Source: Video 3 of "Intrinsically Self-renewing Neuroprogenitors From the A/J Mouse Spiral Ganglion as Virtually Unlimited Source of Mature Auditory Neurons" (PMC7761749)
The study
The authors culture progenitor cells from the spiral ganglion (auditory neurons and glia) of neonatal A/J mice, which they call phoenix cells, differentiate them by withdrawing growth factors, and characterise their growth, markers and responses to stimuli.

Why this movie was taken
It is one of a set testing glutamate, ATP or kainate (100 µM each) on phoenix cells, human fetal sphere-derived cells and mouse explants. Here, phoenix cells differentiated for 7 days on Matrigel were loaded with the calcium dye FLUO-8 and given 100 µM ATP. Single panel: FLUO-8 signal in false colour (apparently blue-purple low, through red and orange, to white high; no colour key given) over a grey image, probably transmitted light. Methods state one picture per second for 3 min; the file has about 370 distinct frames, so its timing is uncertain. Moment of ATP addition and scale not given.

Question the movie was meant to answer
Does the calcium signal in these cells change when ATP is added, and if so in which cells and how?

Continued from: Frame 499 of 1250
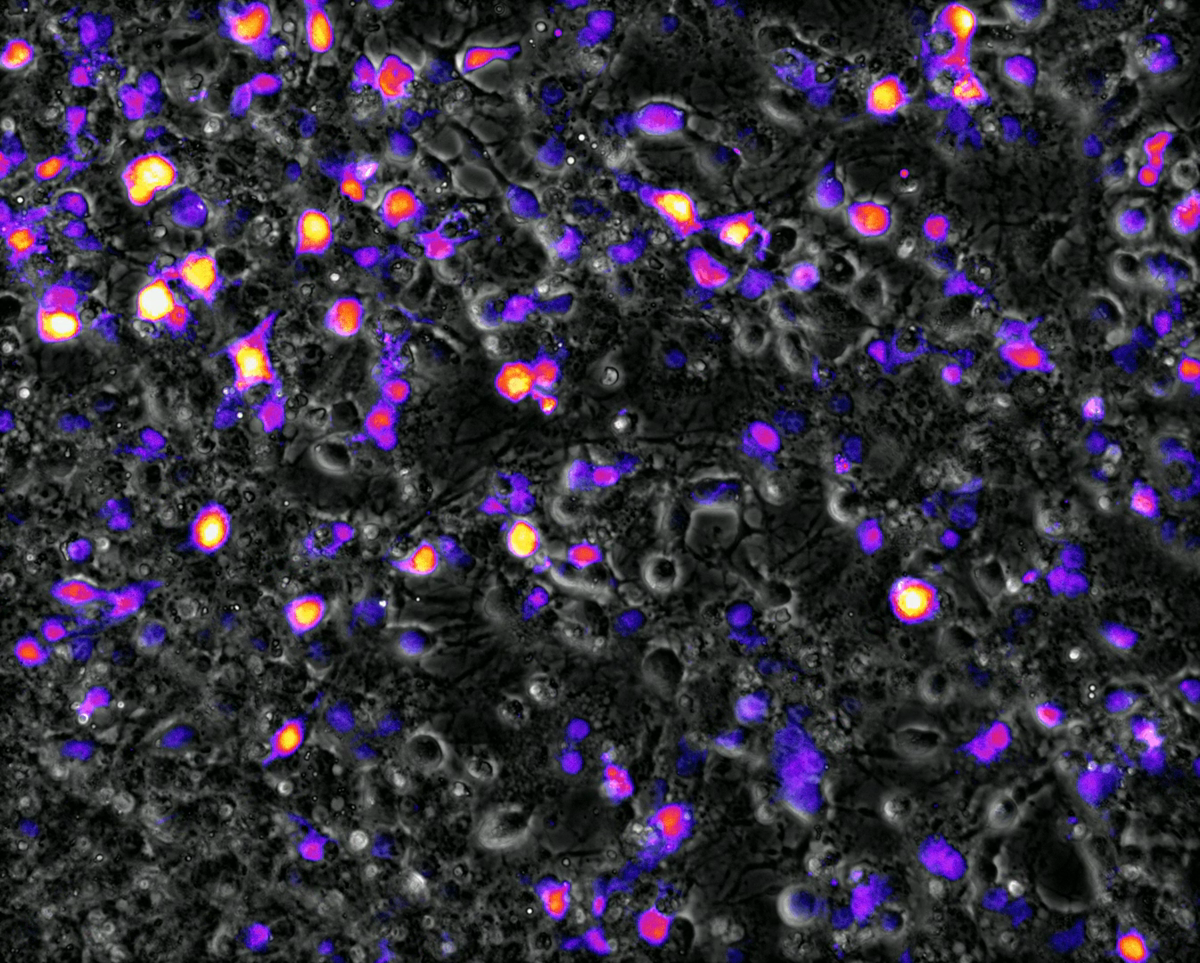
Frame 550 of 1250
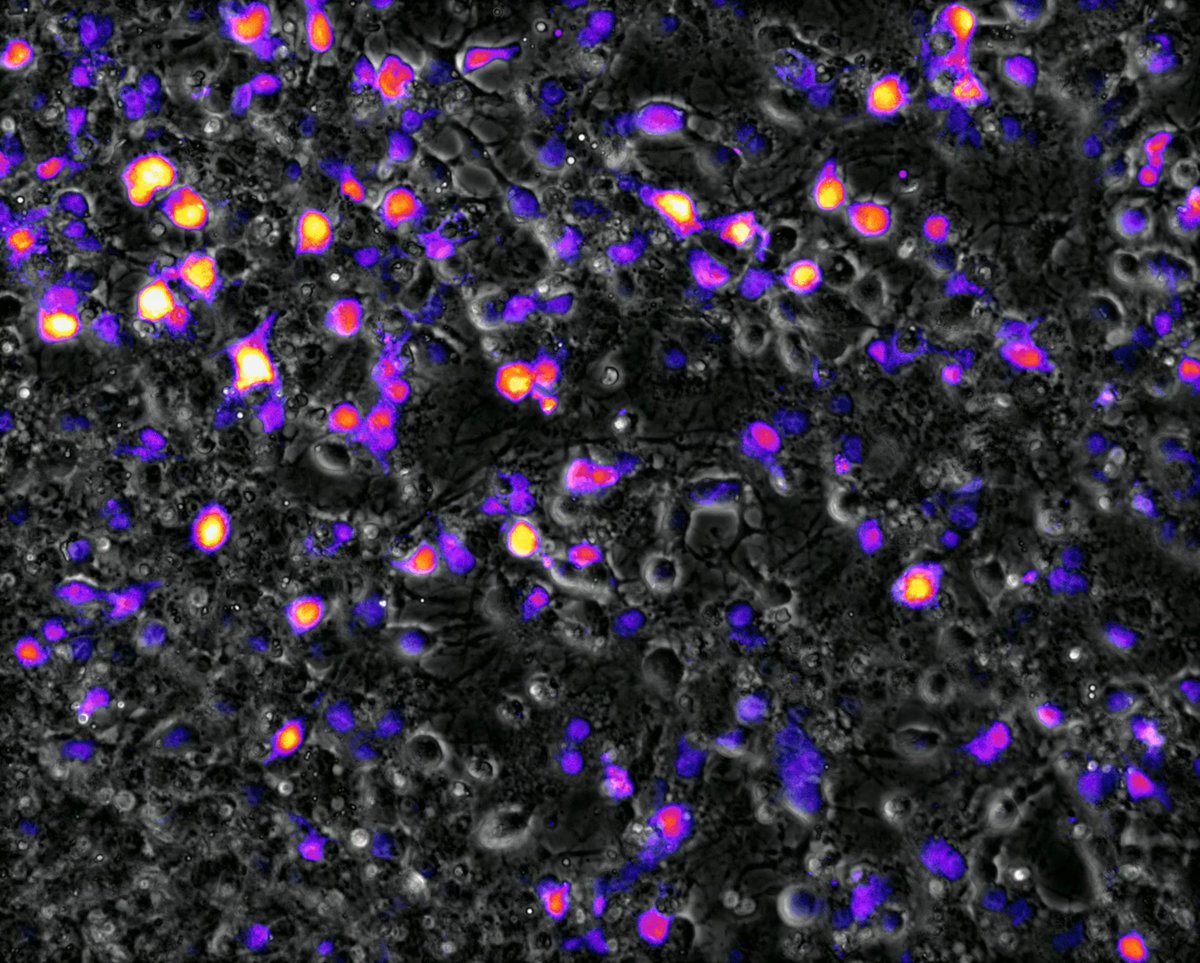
ATP is still recruiting cells, and the newest responders rise steeply from a low baseline. On the left, a round cell touching a large saturated one goes from dim to high FLUO-8 signal in a single step, then edges up again. The round cell that became detectable earlier, to the right of the elongated responder, and a pear-shaped cell above it also climb; the pear-shaped cell rises again later. Such delayed jumps fit IP3 release crossing a threshold, with continued entry probably sustaining them.

At the end, a barely detectable cell beside the vertical chain of responders lights up, as does one in the lower right. Again there is contact with active neighbours but no front, so local spread remains unproven.

Decline has already begun alongside this. In the first step of the interval cells that lose signal outnumber those that gain it by about four to one, mostly by small amounts, and an elongated cell at the left fades steadily in place. Calcium clearance fits, though dye loss is possible; the collapsed round cell at the right margin keeps losing dye. A few large rises and many small losses nearly cancel, so a culture average would hide both.

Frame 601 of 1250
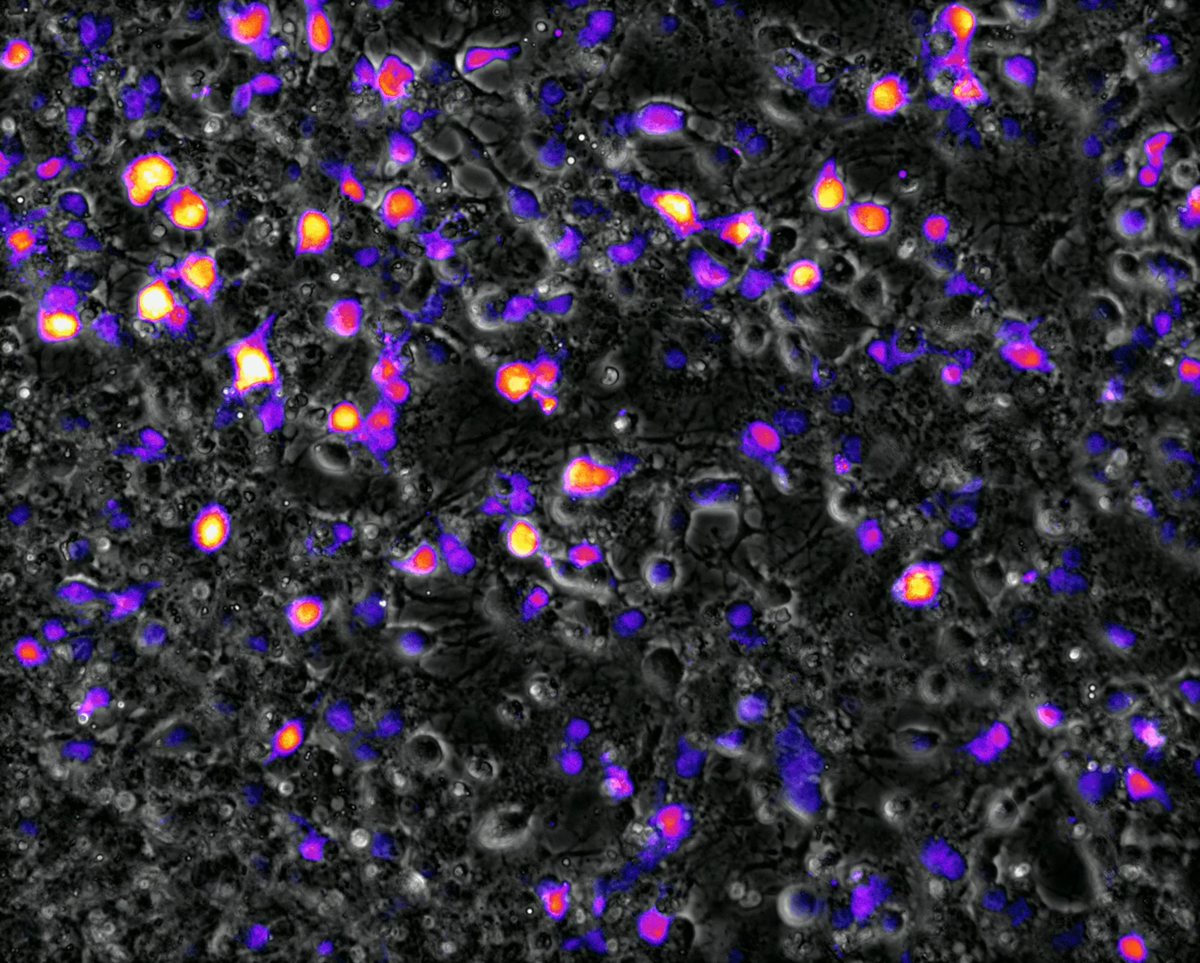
The ATP response is deepening in a few late cells while most of the earlier responders start to lose signal. The round cell beside the vertical chain, which lit up at the end of the last interval, climbs again to a high FLUO-8 signal, yet the chain cells touching it barely change. A lobed cell in the centre also goes from moderate to high across its body without moving. These repeated rises in fixed cells fit further release from stores or added calcium entry. The flat neighbours argue against strong local spread, although near-saturated cells could hide small rises.

One round central cell becomes weakly detectable, and another at the right margin brightens. The very brightest cells on the left hold their level, perhaps because they are near saturation, but most other responders there and along the top slip by several per cent, as does the cell touching the elongated upper-central responder. A shallow loss shared by so many cells fits pumps overtaking calcium entry as P2 receptors desensitise or ATP is broken down; bleaching or dye loss could add to it.

Most of the change arrives in one final step between held images, so its apparent synchrony reflects sampling, not a shared trigger.

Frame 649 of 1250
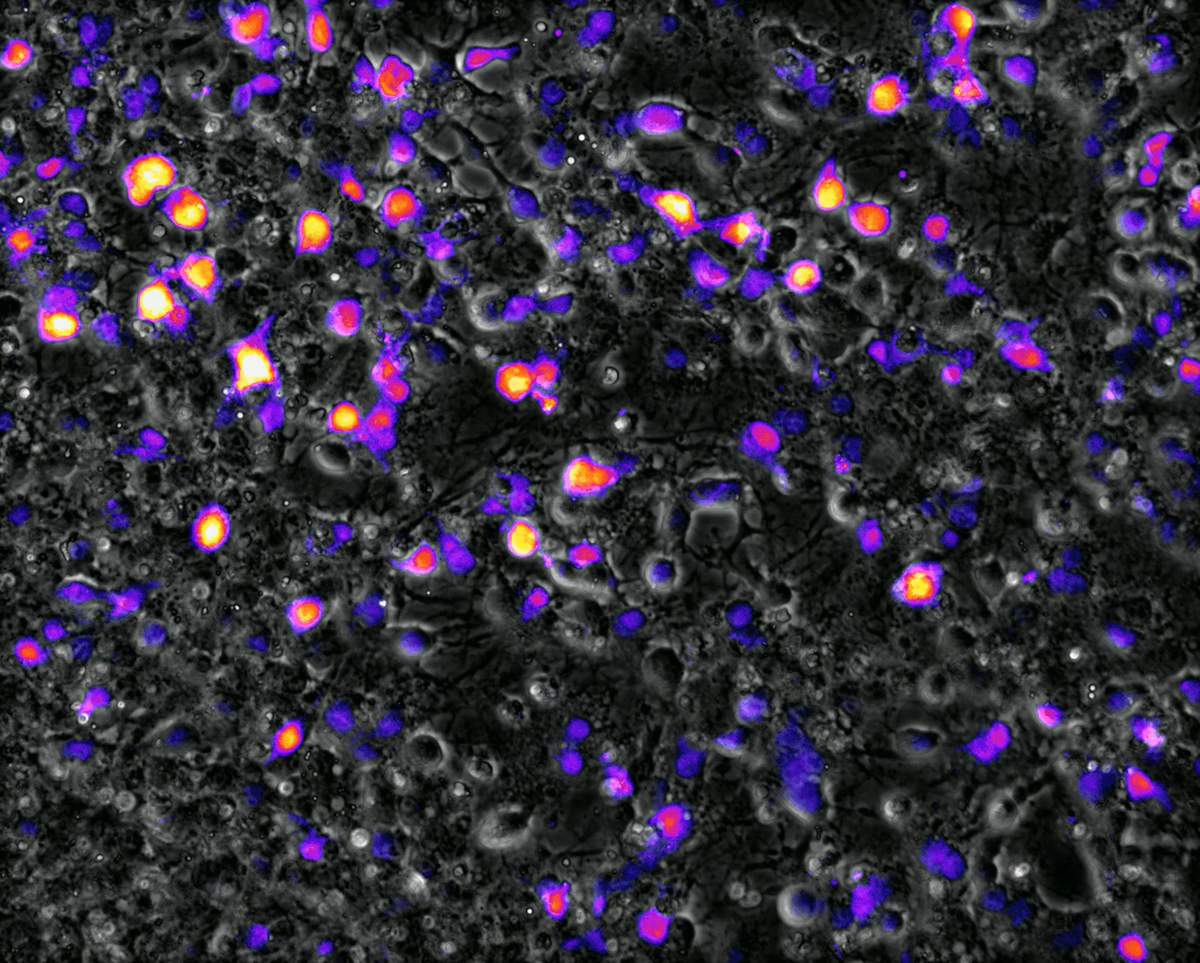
The ATP response shows no visible progress over this interval: responders on the left keep their high FLUO-8 signal, the cells along the vertical chain and the lobed central cell stay at the levels they had just reached, and no silent cell joins. Cells that had declined neither recover nor fall further.

Taken at face value, this would be a plateau in which calcium entry through P2X or store-operated channels balances pumping. However, even the grey image of the cells is almost unchanged, and earlier pauses ended in abrupt steps, so this stretch is probably largely one moment repeated. It therefore cannot show that calcium is truly sustained or that recruitment has ended. The round cell beside the chain is the one to watch: a fall there would point to a store-release transient, while a held level after the next real step would favour continued entry, or damage.

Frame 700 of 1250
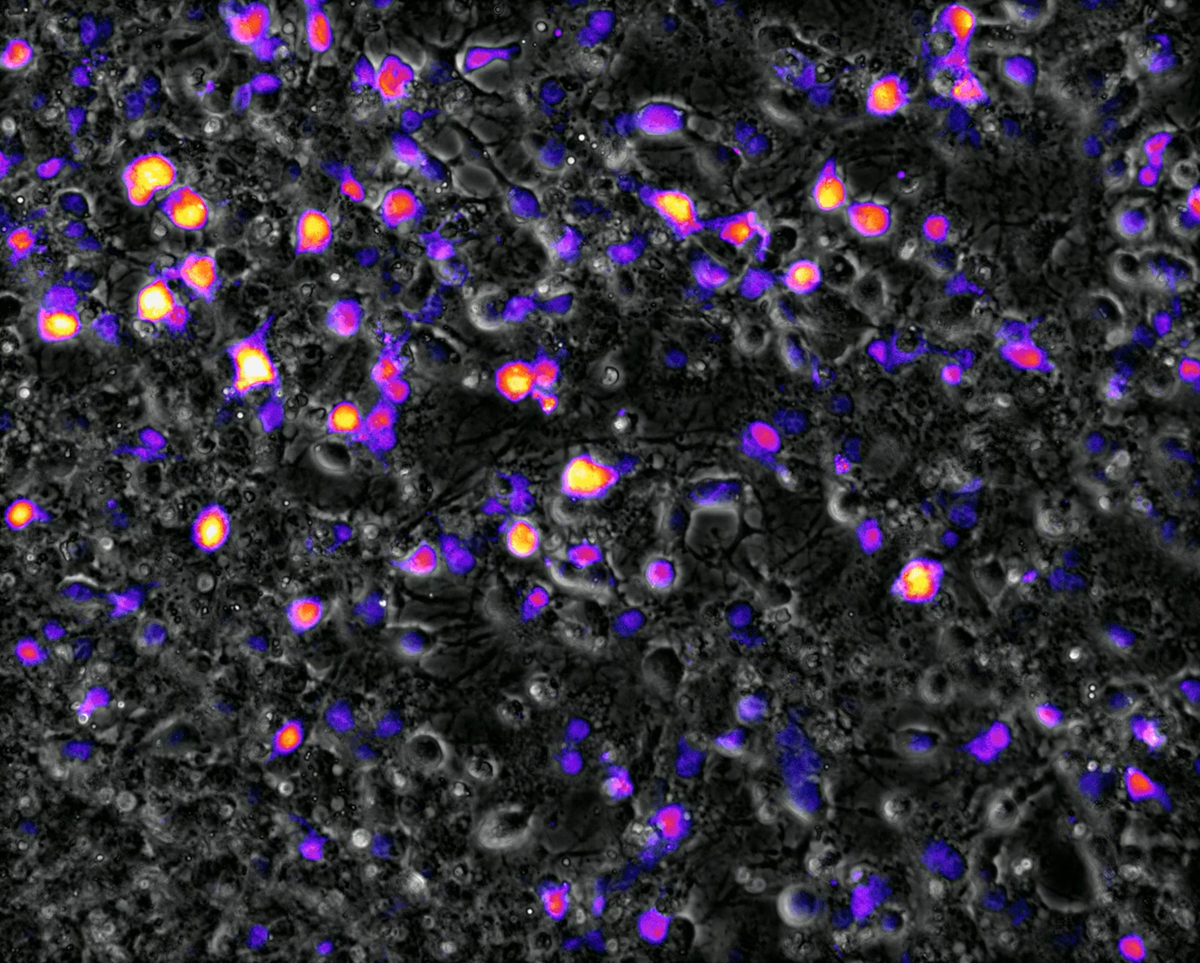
The pause did not mark the end of recruitment: ATP is still drawing in a few late cells, but most earlier responders are now losing signal. A cell at the far left margin goes from barely detectable to moderate, holds, then jumps to near saturation as a short process also fills with FLUO-8 signal. The weakly detectable round cell in the centre rises more modestly, and the lobed cell above it brightens further. The left-margin cell touches no visible bright neighbour, so contact-based spread is unlikely there; a late-crossed threshold for IP3-driven release, or a second rise from calcium entry, fits better.

The round cell beside the vertical chain peaks and then dims slightly, so its calcium is prolonged compared with a brief store release, which favours continued entry or slow clearance. A rounded cell just above the chain dims in place, and over half of the labelled cells across the culture do the same in each step, typically by about 6 or 7 per cent. So many similar small losses fit waning entry or receptor desensitisation acting on the whole culture, though bleaching or dye loss would also act on every cell.

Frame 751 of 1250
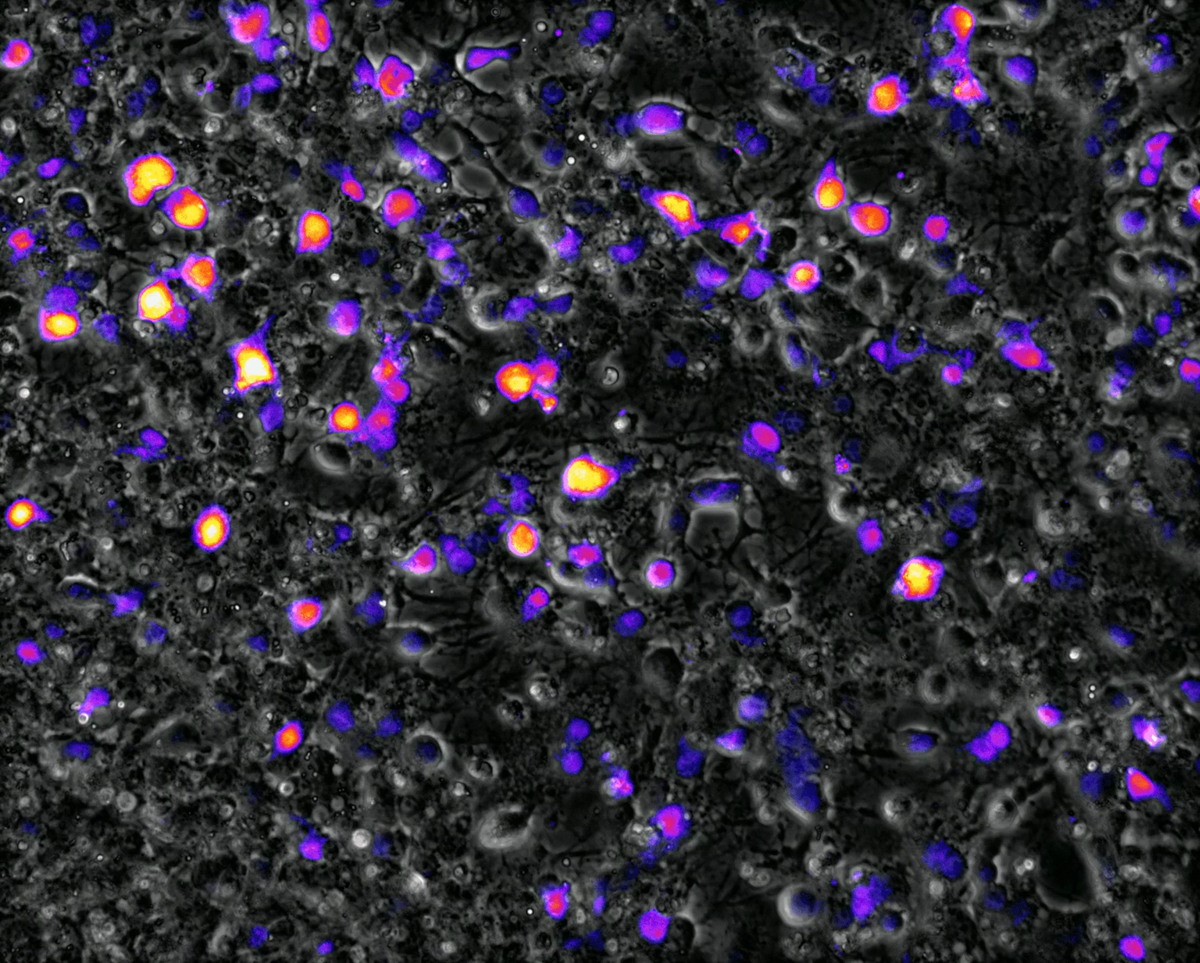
The ATP response has nearly stopped advancing, and calcium is falling in most responders. The culture sits unchanged until one small step at the end, when losses of FLUO-8 signal outnumber gains about ten to one. A cell near the left edge, the rounded cell to the left of the lower-central responders, the upper part of the vertical chain and the round cell beside that chain all dim in place. This fits pumps gaining on calcium entry as P2 receptors desensitise or ATP is broken down, although bleaching or dye loss could contribute.

The latest strong responders behave differently: the recruit at the far left margin gains a little more and the lobed central cell holds. Cells that responded last are still near their peak while earlier ones decline, as expected if each cell runs its own delayed course; saturation could hide a small fall.

Recruitment is now marginal. A small cell below the lobed cell and, more faintly, a round cell in the lower left become detectable. In the upper left, an elongated patch gains signal just as the small cell beside it fades, so this could be one cell sliding or changing shape rather than a new response.

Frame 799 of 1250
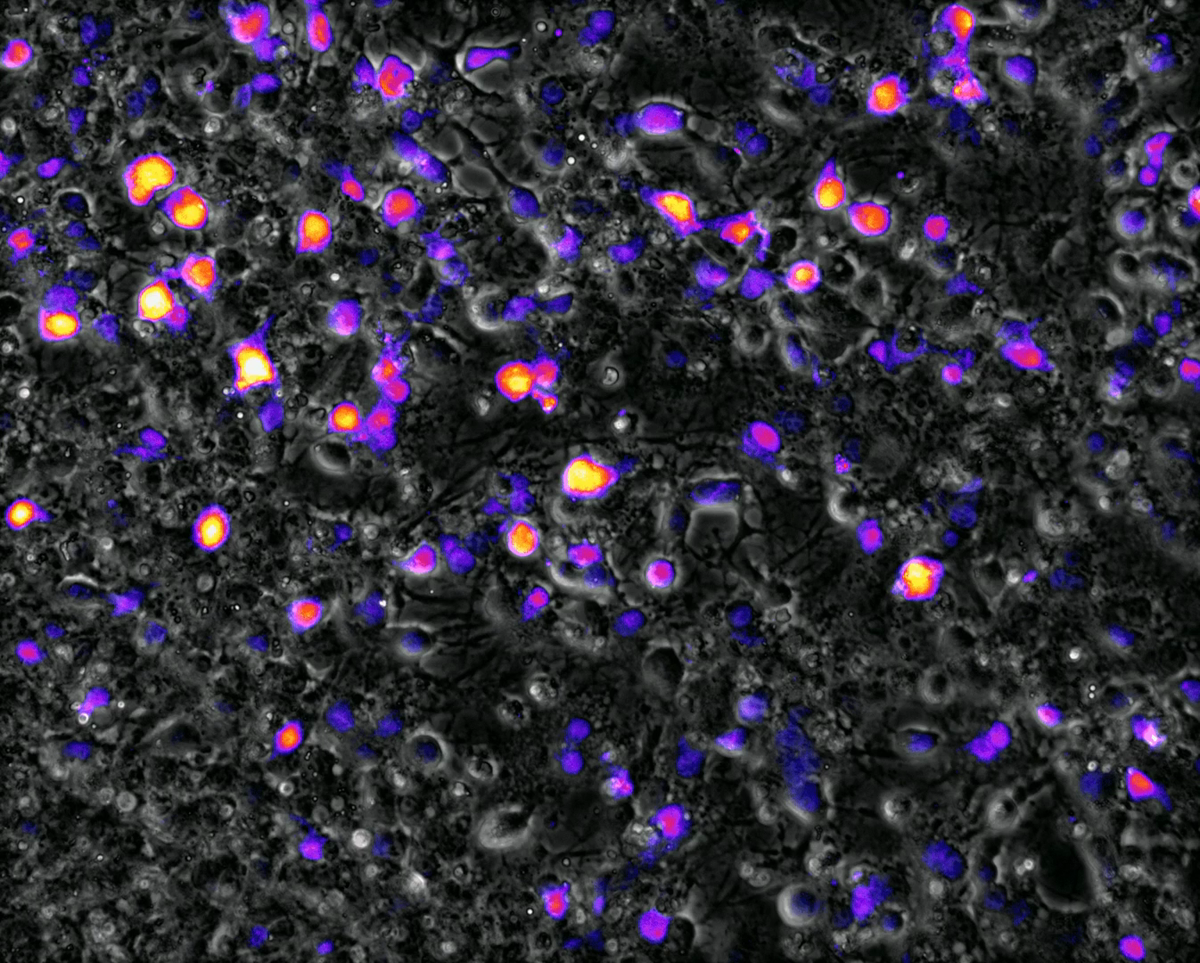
The culture shows no new calcium response to ATP over this interval. Strong responders such as the late recruit at the far left margin, the round cell beside the vertical chain and the lobed central cell keep the FLUO-8 levels they had after the last small step. The cells that had just dimmed fall no further, and the faintly detectable cell in the lower left does not rise.

Steady calcium across so many cells could mean that entry and pumping are balanced, but the fine grey texture of the cells is also unchanged, so this is probably another stretch of repeated frames. The hold therefore adds no evidence for sustained entry, and it cannot show whether the shallow decline has stopped. The next real step should tell more: further dimming in the same cells would support slow clearance, though bleaching or dye loss would still need excluding.

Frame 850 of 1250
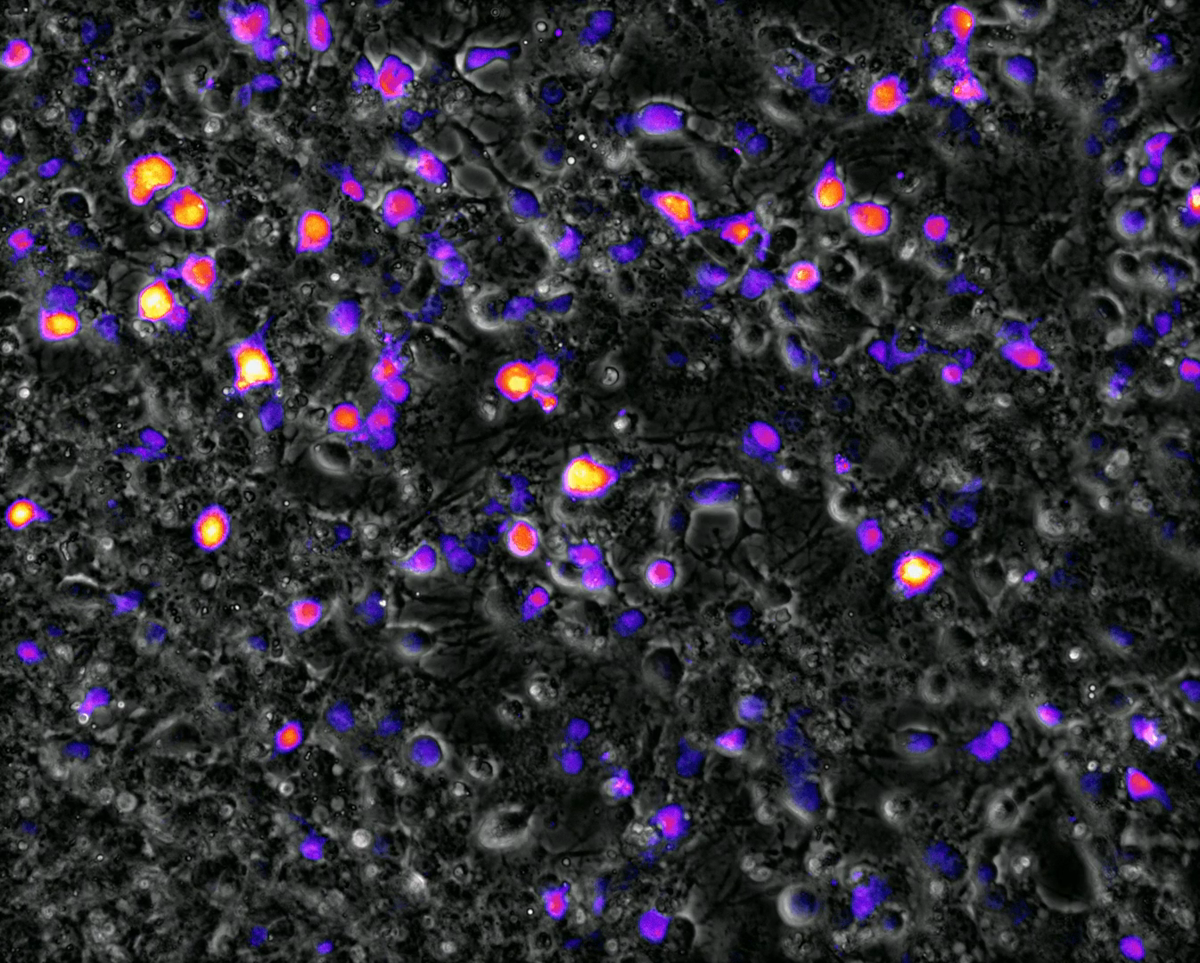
Calcium continues to fall in most responders, although ATP still draws in a few late cells. The round cell beside the vertical chain drops in both steps of the interval, from high to moderate FLUO-8 signal in place, while the chain touching it changes less. Its elevation was prolonged but not permanent, as expected if P2X or store-operated entry wanes and pumps catch up. Several left-hand responders, the oval central cell below the lobed one and many others also dim. The typical loss is about 7 per cent per image and is shared across the culture, so bleaching or dye loss may contribute. In the companion kainate movie, where almost no cells respond, total signal also fades, but by only about 3 per cent per image, so dye loss alone probably does not account for this decline.

A few cells still rise. An elongated cell in the upper left creeps from dim to moderate, a round lower-left cell goes from faint to clear, and a small one below the lobed cell brightens over both steps. These separate onsets fit thresholds that differ between cells, and uniform bleaching could not produce them. The saturated cell on the right brightens but also shifts slightly, so its gain is a weaker case for calcium entry.

